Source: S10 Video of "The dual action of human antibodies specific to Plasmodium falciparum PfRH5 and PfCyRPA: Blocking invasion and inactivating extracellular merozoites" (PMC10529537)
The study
The authors film live blood-stage malaria parasites (P. falciparum, clonal 3D7) with human red blood cells, adding monoclonal antibodies against PfRH5 or PfCyRPA, two proteins of a parasite complex needed for invasion. They compare the parasites' behaviour with that seen with a control antibody against Ebola virus (EBL 040).

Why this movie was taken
It is the example for Cy.007 whole IgG at 400 µg/mL. Cy.007 binds PfCyRPA and has variable regions from vaccinated chickens on a human IgG1 constant region; other movies show its Fab fragment and other antibodies. It is a single grey panel with no fluorescent marker mentioned, apparently transmitted light. Merozoites are filmed around their release (egress) from a schizont among red blood cells. The printed clock runs from -3.00 s to 599.50 s; what zero marks is not stated, but it is probably egress. Playback is 10x live speed. No scale bar is visible in the frames supplied.

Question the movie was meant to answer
With this antibody present, how do the merozoites interact with red blood cells, do any enter, and does the parasites' appearance change over time?

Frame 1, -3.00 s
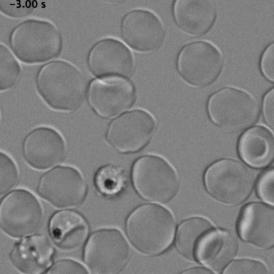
The system is a *P. falciparum* blood-stage culture about to pass from one host cell to the next. A schizont, an infected red cell packed with daughter merozoites, normally ruptures and scatters them. Each merozoite then has a few minutes at most to attach to a fresh red cell, deform its membrane, reorient its apical end, open a path through the RH5–CyRPA–RIPR-containing complex, form a tight junction and push inside; the host cell then often crenates into a spiky echinocyte. Cy.007 binds CyRPA, so the test is whether merozoites can still get past attachment and deformation, and what becomes of those that cannot.

Here the likely schizont is still intact: a small, rounded, granular cell among the red cells, with its haemozoin, the crystal left from haemoglobin digestion, compacted into one dark mass, as in a mature parasite. Its rounding suggests egress is close, which fits a clock just before zero. Its neighbours are smooth discs with no attached merozoites, a baseline for later deformation or crenation. Toward the lower left, a second pigmented cell holds a parasite, and an irregular cell beside it carries refractile spots of uncertain origin, so spots there should not be counted as products of this egress.

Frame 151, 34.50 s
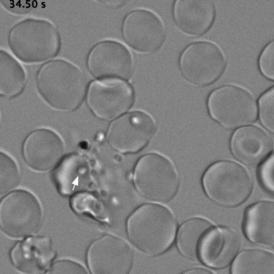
Egress has happened, and the released merozoites are engaging red cells. The schizont is whole at -3 s and burst by 3.25 s, leaving its haemozoin as a free dark mass among scattered merozoites, which supports zero marking egress. Merozoites reach several neighbours within seconds. One probably travels along the rim of the red cell above and lies over its face by 34.5 s, though that cell stays nearly smooth.

The red cell beside the burst site responds most: by 22 s, with the arrowed merozoite against it, its outline is angular, and it then buckles and folds. The pigmented infected cell below is also contacted and is drawn into a teardrop, its pigment lost among the folds. In other invasion studies, such deformation reflects surface-ligand binding and the parasite's actomyosin motor, upstream of RH5–CyRPA. Cy.007 therefore leaves attachment and deformation possible here. The arrowed merozoite's position over the cell does not establish entry, and no echinocytosis is evident.

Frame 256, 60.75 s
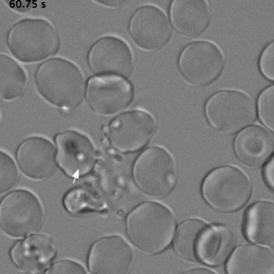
The first bout of host deformation is relaxing while the arrowed merozoite stays put. The red cell beside the burst site loses its deep fold by about 47 to 52 s and lies flatter, though still angular, with other merozoites along the edge facing the burst. The arrowed merozoite keeps its place on that cell as it shifts, which suggests firm attachment. In untreated invasions, deformation also subsides before entry, so relaxation alone cannot tell a stalled parasite from one proceeding; it remains a distinct refractile body, and the cell shows no echinocyte spikes. Filmed untreated merozoites usually spend only about 9 to 13 s between contact and the start of entry (PMC4344246), so this one is already slow, as partial interference by Cy.007 might make it.

The dark mass crossing this cell is the freed haemozoin, drifting over it and blurring out of focus, not pigment from a new parasite. Elsewhere contact continues: one merozoite reaches the edge of a more distant red cell by 57 s, and others cluster on the cell above the burst. The pigmented cell stays folded, its tapered tip persisting, perhaps held by an attached merozoite.

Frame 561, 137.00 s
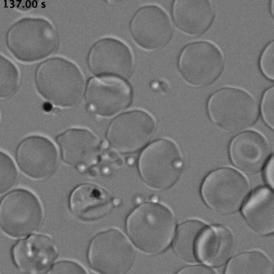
The arrowed merozoite very probably enters its red cell in this interval, despite Cy.007. From about 64 to 73 s that host buckles violently, more than before, and folds around the contact site. It then flattens with the merozoite still a bright body over its face at 74.5 to 78 s. Between about 79 and 87 s this body dims steadily in place, on a flat host, while merozoites just outside stay bright, which argues against simple defocus or detachment. A merozoite loses contrast as haemoglobin-filled cytoplasm surrounds it, and under the control antibody the marked invader fades in the same way over a similar time. Entry normally takes about 10 s (PMC4344246). A small dim spot can be made out within the cell again by about 131 to 137 s. The host stays angular but has no echinocyte spikes.

This parasite spent the best part of a minute on its host first, so the antibody may have slowed rather than stopped it. The others fare differently. The pigmented cell unfolds by about 100 s, losing its tapered tip and revealing compact internal haemozoin, and the cell above the burst keeps a smooth outline, its face now clear of merozoites, which probably let go. Many parasites are still distinct refractile spheres, clustered near the burst or along red-cell margins, which fits weak or reversible attachment with CyRPA function blocked. Bivalent IgG might promote clustering, but leftover schizont material could also hold them together.

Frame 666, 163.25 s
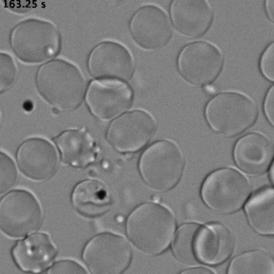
The invaded red cell is now crenating into an echinocyte, about a minute after the merozoite faded into it. Its angular outline gains bumps around 146 to 150 s and is knobbly around the margin by 154 to 163 s. In other work, echinocytosis starts on average 31 to 38 s after entry (PMC4344246) and depends on the RH5–basigin step, because merozoites given RH5-blocking antibody deform red cells without crenating them, whereas merozoites blocked later, at the tight junction, still cause it. At least one parasite has therefore got past the CyRPA-dependent step. A small dark spot remains inside the cell through the crenation, as expected of an internalised parasite, although bumps and refractile merozoites passing over the face make it hard to follow and an arrested entry cannot yet be ruled out.

Elsewhere, attachment looks reversible. The central cluster thins, and the cell to its right loses the merozoite on its face. A merozoite shifts across the upper-left cell without deforming it, while others reach a distant cell's edge by 142 s, where at least one stays. These hosts stay essentially smooth.

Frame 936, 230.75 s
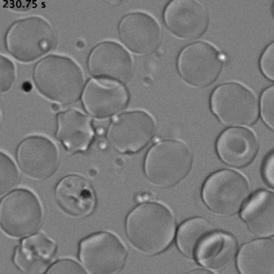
The invaded red cell passes through full echinocytosis, with a small dark body still inside it. Its many small bumps give way by 197 to 208 s to fewer, broader spikes, and its profile is visibly smaller than before crenation, as the membrane draws up into projections. One interior dark spot keeps roughly the same place among the shifting folds, so it is probably the parasite that faded into this cell, not yet recognisable as a ring; other dark patches change with the spikes and are folds.

The other merozoites engage hosts without provoking a response. One wanders over the upper-right red cell, from its lower edge across the face to its far rim, while that cell stays smooth. A merozoite appears over the cell beside the echinocyte at 208 to 219 s and has left its face by 230.75 s; another contact leaves a small dark notch on that cell's lower margin, prominent from about 205 s. Such mostly weak, mobile contact fits parasites that can still adhere but not commit, as expected with CyRPA blocked, though Brownian drift could also move them. Several remain free as round bodies, some gathering at a lower red cell's edge, and nearly four minutes after egress their invasive capacity is probably waning.

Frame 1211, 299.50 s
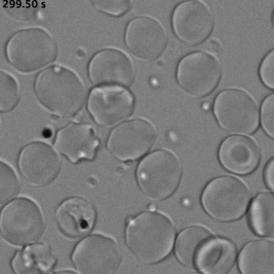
The echinocyte stays crenated, and the parasite inside persists as a small, indistinct dark body. Its spikes sharpen along the lower and right margins by 242 to 264 s and persist at 299.5 s, more than two minutes after crenation began, while the opposite margin is somewhat smoother. In other work, echinocytes keep their shape for 5 to 10 minutes before recovering (PMC4344246), so this duration is ordinary after invasion. The dark body stays in the same part of the cell, beside the spiky margin, without yet showing a ring outline.

The other merozoites mostly drift or let go. The one at the rim of the upper-right cell is off it by 242 s, the upper-left cell's face is clear by 277 s, and bodies crossing the two cells beside the echinocyte leave them undeformed. Freed haemozoin, which cannot move itself, travels comparable distances, so drift could explain much of this wandering. At least one body remains at the lower red cell's edge, and others float free as round, refractile spheres. Five minutes after egress, this fits parasites that have probably missed their invasion window.

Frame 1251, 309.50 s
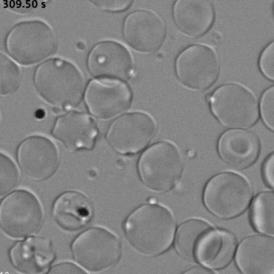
Past five minutes, the merozoites still outside touch red cells but cannot turn contact into commitment, and one pair on the lower red cell shows two grades of adhesion. The merozoite at that cell's upper edge holds its place throughout, so it is probably truly attached. Another on the same cell comes off by about 303 s, and it, or a similar body, is back at the margin by 306 s. That is brief, reversible contact of the kind weak ligand binding or drift alone could give.

Free bodies also reach the upper central cell's rim, leave and return, while the one beside the right-hand cell settles against its edge by 308 to 309.5 s. Another comes into focus over the upper central cell's face, which does not show entry. None of these hosts buckles or crenates, although the right-hand cell looks slightly pointed at the contact.

The strong early deformation has not returned, which fits a fading motor or exhausted ligand release as well as CyRPA blockade. The echinocyte remains spiky; the body inside it is faint and not yet clearly a ring.

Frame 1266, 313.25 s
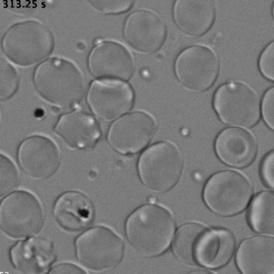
Merozoites are sampling red cell surfaces without anchoring. On the upper central cell, one crosses from the middle of the face to the upper-left rim by 313.25 s, so it was lying on or over the cell, not inside it. A second body at that cell's right edge is already free by 310.75 s. The merozoite I described as settling on the right-hand cell instead travels along its margin to the top, and that cell's slight point is gone. Another moves from the lower cell's left margin onto its face, while the one at the top of that cell holds.

These paths span roughly half a red cell in under four seconds. Residual gliding or host cell rotation could produce that, but so could Brownian motion with weak tethering. None of these hosts buckles or newly crenates, which is consistent with contact that never reaches junction formation under CyRPA blockade, or with parasites past their prime. The echinocyte keeps its spikes, and one body stays in the gap between it and its upper neighbour.

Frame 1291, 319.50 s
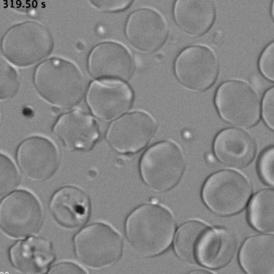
Merozoites are now letting go of red cells more often than they hold on, so contact still ends without invasion. The one at the upper-left rim of the upper central cell stays there until about 316 s, then is free in the medium above it by 317 s. The merozoite on the right-hand cell slides over the top and along its far margin by 315.75 s, leaving that cell clear. The body on the lower cell's face fades within about 4 s without denting it. It probably drifted out of focus, since entry normally takes longer, with the parasite pressing in at one point.

Attachment is not lost everywhere: the merozoite atop the lower cell keeps its place, as does one near the upper rim of the cell above the echinocyte. A free body also reaches the edge of the dimpled cell at right, which does not deform. This mix of firm and fleeting contact fits adhesion upstream of the CyRPA step, though ageing merozoites could behave similarly. The echinocyte remains spiky.

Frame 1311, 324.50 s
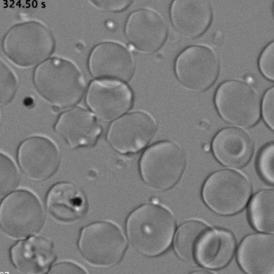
Merozoites keep meeting red cells, but even lengthy contact does not progress to invasion. The body over the lower cell's face, faded at 319.5 s, regains focus there from about 322 s, supporting my reading that it had moved out of focus rather than entered. Its host stays round, and the merozoite atop that cell still holds on.

Another merozoite reaches the upper central cell's right margin by 322 s, slides along it and is in the gap toward its neighbour by 324.5 s. The one at the dimpled cell's edge separates by about 323 s, then returns close to it, and bodies come into view over the two cells flanking the echinocyte. None of these hosts buckles or newly crenates.

The freed haemozoin also moves in and out of focus, so Brownian motion probably explains much of this traffic, with weak adhesion prolonging some contacts. That fits CyRPA blockade or spent merozoites. The echinocyte remains spiky, its lower-left margin now more angular.

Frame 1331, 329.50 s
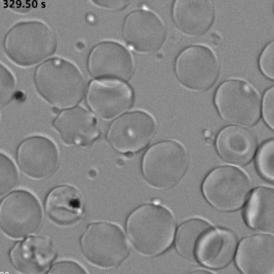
Red cell contact still leads nowhere for these merozoites; they move on and off cell surfaces but none commits. On the cell beside the echinocyte, a merozoite moves from the lower margin to mid-face by about 326 s and stays there, sharpening by 329.5 s. On the right-hand cell, another passes from outside the rim to over the face by 327 s, returns to the rim at 328.25 s, then lies over the face again, so this shift is not entry. The lower cell's face body fades again by 327 s, without a dent, supporting repeated focus change rather than invasion.

Firmer adhesion persists for the merozoites atop the lower cell, near the upper rim of the cell above the echinocyte, and in the gap beside the upper central cell. The body at the dimpled cell separates and lies beside a second one, perhaps loosely clumped.

Hosts neither buckle nor newly crenate, consistent with CyRPA blockade or spent merozoites, while Brownian motion could supply most movement. The echinocyte remains spiky.

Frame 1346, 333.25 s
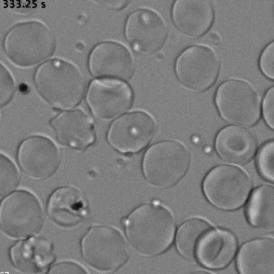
Merozoites keep exchanging one red cell contact for another. The merozoite in the gap beside the upper central cell is against that cell's rim at 330.75 s, back in the gap at 332 s and over the lower face of the neighbour, the uppermost complete cell, by 333.25 s, so I was wrong to count it as firmly adherent. A second merozoite passes from the top rim of that uppermost cell onto its face. On the right-hand cell, the parasite shifts to the far margin and is no longer visible by 333.25 s, with no dent or crenation to suggest entry.

The pair near the dimpled cell comes apart, which argues against stable IgG cross-linking of these two. On the lower cell, a merozoite appears at the left margin by 330.75 s and stays, perhaps the earlier face body, while the one on top still holds.

The echinocyte's left spike sharpens, so its membrane is still remodelling rather than fully recovering. The other contacted hosts do not buckle, consistent with CyRPA blockade or spent parasites moved mostly by diffusion.

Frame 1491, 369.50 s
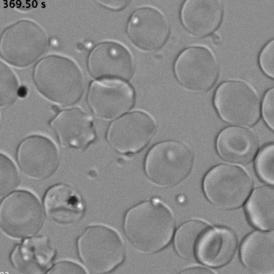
The parasite inside the echinocyte is becoming recognisable, while the merozoites left outside are losing even their longer attachments. From about 345 s a small oval outline with a paler centre shows within the crenated cell and is still there at 369.5 s. It lies in the region where the dark internal body was, and probably marks the invader beginning to spread into a ring, four to five minutes after it entered.

Outside, the merozoite I counted as firmly adherent on the cell above the echinocyte sits at its upper rim until about 352 s, is briefly just off it at 357 s, and has left by 369.5 s, so that hold was reversible. The one on the echinocyte's neighbour moves to the lower margin by 345.75 s and is gone by 352 s, without denting its host. On the lower cell, a merozoite appears to cross from the left margin over the face to the far rim by 352 s, then floats free. Another, over the central-right cell from 352 s, keeps changing place across a smooth face, so it is not anchored at a junction. Only the merozoite atop the lower cell stays put, perhaps tethered by surface ligands.

Weak adhesion plus diffusion would explain these contacts, with CyRPA blockade or age preventing commitment. The echinocyte remains crenated; a refractile spot fixed at its lower margin could be a retained merozoite or a membrane bump.

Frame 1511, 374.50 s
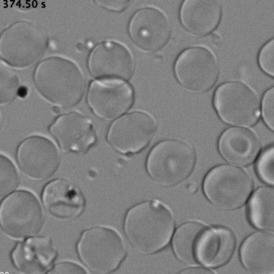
Merozoites keep finding red cells, but the contacts remain mobile and none progresses toward entry. On the uppermost complete red cell, one shifts from near the rim to mid-face within 5 s while its host stays round. On the upper cell of the overlapping pair, a merozoite returns from the face to the top rim, while a second touches the margin by about 371 to 372 s and then backs off. Another reaches a right-hand cell's margin at 372 s, lies over its face at 373.25 s and is back at the edge by 374.5 s. Such reversals fit loose adhesion plus diffusion better than an apical junction, which should hold the parasite at one point.

The body over the central-right cell also wanders and blurs without denting it. The merozoite atop the lower cell alone clearly keeps its anchorage, yet it has not moved inward. This fits CyRPA blockade or spent parasites. The echinocyte remains crenated, and the spot at its lower margin stays fixed, still compatible with a retained merozoite or a membrane bump.

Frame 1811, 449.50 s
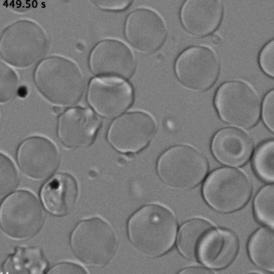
The invaded cell now shows a ring-like parasite inside and is beginning to recover its shape, about five minutes after its spikes appeared. From about 389 s a small outline, dark-edged with a paler centre and roughly a quarter of the host's width, is distinct within it. It changes from oval to round and back as it turns, travels with the host, and remains at 449.5 s, so it is very probably the young ring stage that grew from the arrowed merozoite. The host is clearly crenated to about 412 s, then its projections flatten and its profile widens towards its size before crenation. The refractile spot at the lower margin is carried round the edge as the cell turns, which favours a membrane bump.

The merozoite atop the lower cell moves from the rim to well over the face between 387 and 449.5 s. It remains a bright, discrete sphere on a smooth host, unlike the invader, which dimmed within seconds, so rolling of the host with its attached parasite, or slippage along its surface, is likelier than entry. A second merozoite rests against that cell's margin from about 389 to 412 s and then leaves.

Other faces clear, and free merozoites remain rounded, consistent with CyRPA blockade or exhaustion. Separately, the irregular lower-left cell becomes densely spiky, with no entry seen to explain it.

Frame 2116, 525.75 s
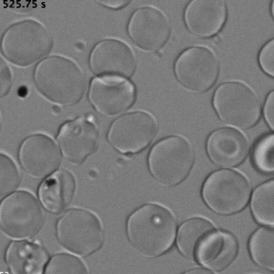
The young ring persists and its host goes on recovering, though the outline is not yet smooth. The ring-like body dims at about 480 to 500 s and is sharp again by 513 to 525.75 s, when it is a dark-edged oval around a paler centre. It seems to change orientation as well as focus, as newly formed rings do when they turn inside the cell. The host's margin is angular by 462 s and shallowly scalloped at 513 to 525.75 s, but these undulations are much lower than the earlier spikes and the cell has regained about its original width, so the membrane and skeleton are settling more than six minutes after crenation began. A refractile spot on its upper margin at 525.75 s could be another merozoite touching from outside.

The merozoite over the lower red cell stays a bright, discrete sphere almost in place while its host keeps a smooth outline, fitting surface attachment, although its depth cannot be judged. Several other round bodies barely move, probably merozoites settled on the glass. They keep a compact, rounded outline instead of spreading as a ring does. This continues to fit CyRPA blockade or spent merozoites for the parasites that stayed outside.

The irregular lower-left cell loses most of its spikes, exposing its refractile contents, so its crenation was reversible.

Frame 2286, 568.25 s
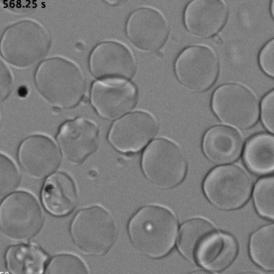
The ring stays visible inside its host while the merozoites outside act as passive passengers. Between 526 and 566 s the internal body appears by turns as a round and an oval ring, sometimes with a darker dot on its rim, and is fainter but still present at 568.25 s. Membrane folds would be expected to shift with the margin, whereas this outline keeps its size and sits apart from the scallops, so a parasite is much the likelier reading. The host's margin is still shallowly scalloped, nearly seven minutes after crenation began.

The refractile spot on its upper edge is gone by 533 s, while a small body appears just above and lies in the gap between two neighbouring cells by 547 s. The spot was therefore probably a second merozoite that detached, not one entering.

The merozoite over the lower red cell shifts slightly toward mid-face as a bright sphere, its host smooth. This favours surface attachment with some slippage or host rolling. Blurred refractile bodies pass around and over an upper-right cell between 539 and 561 s without deforming it, consistent with floating, non-committing merozoites.

The pigmented cell turns or unfolds a little, showing its haemozoin beside a curved internal boundary; this is the older infection, not a new entry.

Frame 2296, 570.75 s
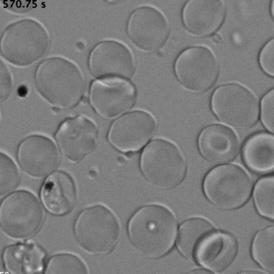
The system is essentially unchanged over these 2.5 s: no further merozoite enters, and no host newly buckles or crenates. The merozoite over the lower red cell stays a bright, discrete sphere and shifts only slightly across its face, while its host remains smooth, consistent with an attached but uncommitted parasite. The body just below the central red cell comes into sharper focus, and a blurred one floats between the upper-right cells, as expected of small particles moving by diffusion. The two round bodies in the open medium keep their places, so they are probably settled or stuck to the glass.

Two red cells with no visible merozoite, the dimpled one at right and the smooth one beside the merozoite-bearing cell, drift as far or farther than that merozoite does. Small parasite displacements this late therefore need no motor activity.

The invaded cell remains shallowly scalloped, and its internal ring is faint but still in place. Block of CyRPA and loss of fitness both remain compatible with the merozoites that stayed outside.

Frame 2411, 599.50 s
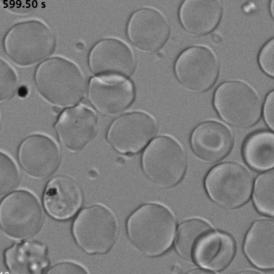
One invaded cell and many stranded merozoites are what this egress leaves behind. The ring inside the crenated cell is distinct again at about 575 to 590 s and fainter at the end, when only a small dark dot is clear. Its host is still angular but has fewer, lower bumps, so it has largely recovered. The arrowed merozoite therefore very probably completed entry and began ring development with Cy.007 present.

The last bright merozoite that seemed firmly held lets go of its host. On the lower red cell it shifts upward by 575.75 s, blurs and crosses to the lower-right margin by 584.5 s, then clears the face; a similar bright body lies free below the cell by 587 to 589.5 s. My "stable attachment" was therefore at most loose tethering, and its host never buckled. A dull body is still lodged at the lower margin of the invaded cell's neighbour, without entering.

The older infected cell unfolds into a rounder disc. A red cell beside it turns slightly angular without a visible merozoite, so late shape change alone is not evidence of invasion. Bright merozoites float free, two of them close together at upper right, and those settled on the glass are still small, round and compact. Overall, early deformation, one slow invasion and no other entry fit a strong but incomplete block at the CyRPA-dependent step, though a single egress cannot separate that from parasites that would have failed anyway.

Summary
Merozoites leave a ruptured schizont, bind and deform fresh red cells, then need the RH5–CyRPA complex before junction formation and entry. Cy.007 binds CyRPA, so early contact should survive while commitment fails. Here most merozoites behave that way, but one very probably invades. The schizont was whole at -3 s and burst by 3.25 s. By 22–34.5 s merozoites were deforming the nearest red cell and the older pigmented infected cell. The arrowed merozoite stayed on the nearest cell, which folded violently at about 64–73 s. The merozoite then dimmed in place at about 79–87 s, as the marked invader does with the control antibody. From about 146 s that host crenated into an echinocyte, with a small dark body inside. A ring-like outline showed from about 345 s, was clear from 389 s and persisted through the 590s, while the host's spikes flattened and it regained its width after about 450 s. Other merozoites drifted on, over and off smooth hosts (324.50, 374.50 s). The longest-held bright contact, on the lower red cell, ended between about 575 and 590 s. Weak adhesion and diffusion would account for most of this traffic; the haemozoin and uninfected red cells also drifted.

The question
Mostly answered. With Cy.007 present, merozoites attached to and strongly deformed host cells early (22–86 s). One entered: fading in place, later echinocytosis and a lasting internal ring all fall in the same cell. I saw no other entry. Its pre-entry contact lasted the best part of a minute and crenation began about a minute after it faded, against usual means of 9–13 s before entry and 31–38 s from entry to echinocytosis (PMC4344246), so it may have been slowed. Later contacts by other merozoites were weak and reversible. As for appearance, the merozoites left outside hardly changed: those floating stayed bright and round, and those settled on the glass stayed small, dull and compact to 599.50 s. They did not spread into the irregular pseudo-rings seen from about 3 minutes with the anti-RH5 antibody R5.004; merozoites with Cy.007 Fab also stayed compact. One egress cannot give an invasion rate, so repeated events and controls are needed.

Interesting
1. The invasion was slow and late. Partial CyRPA occupancy may let a merozoite reach the entry step only after repeated attempts, or this parasite may simply have been slow. I am confident of the sequence, and less so of the exact start and end of entry. Calcium-dye-loaded red cells with fluorescent parasites and a rhoptry marker, at graded Cy.007 doses, would test it.

2. Stranded merozoites kept their compact shape with Cy.007, whereas R5.004 left them spreading into pseudo-rings. Blocking CyRPA with this antibody may prevent a signal that starts ring-like development outside the cell, or the parasites may have been less viable. I am confident of the round shape of the settled bodies, not of the cause; viability and rhoptry-release markers would help.

3. The red cell right of the echinocyte has a small dark notch on its lower margin, faint from about 145 s, larger from about 205 s and present to the end. This could be one or more merozoites lodged there without invading, a remnant or a membrane defect. The cell never crenated. Confidence is moderate; fluorescent parasites and gentle flow would distinguish these.

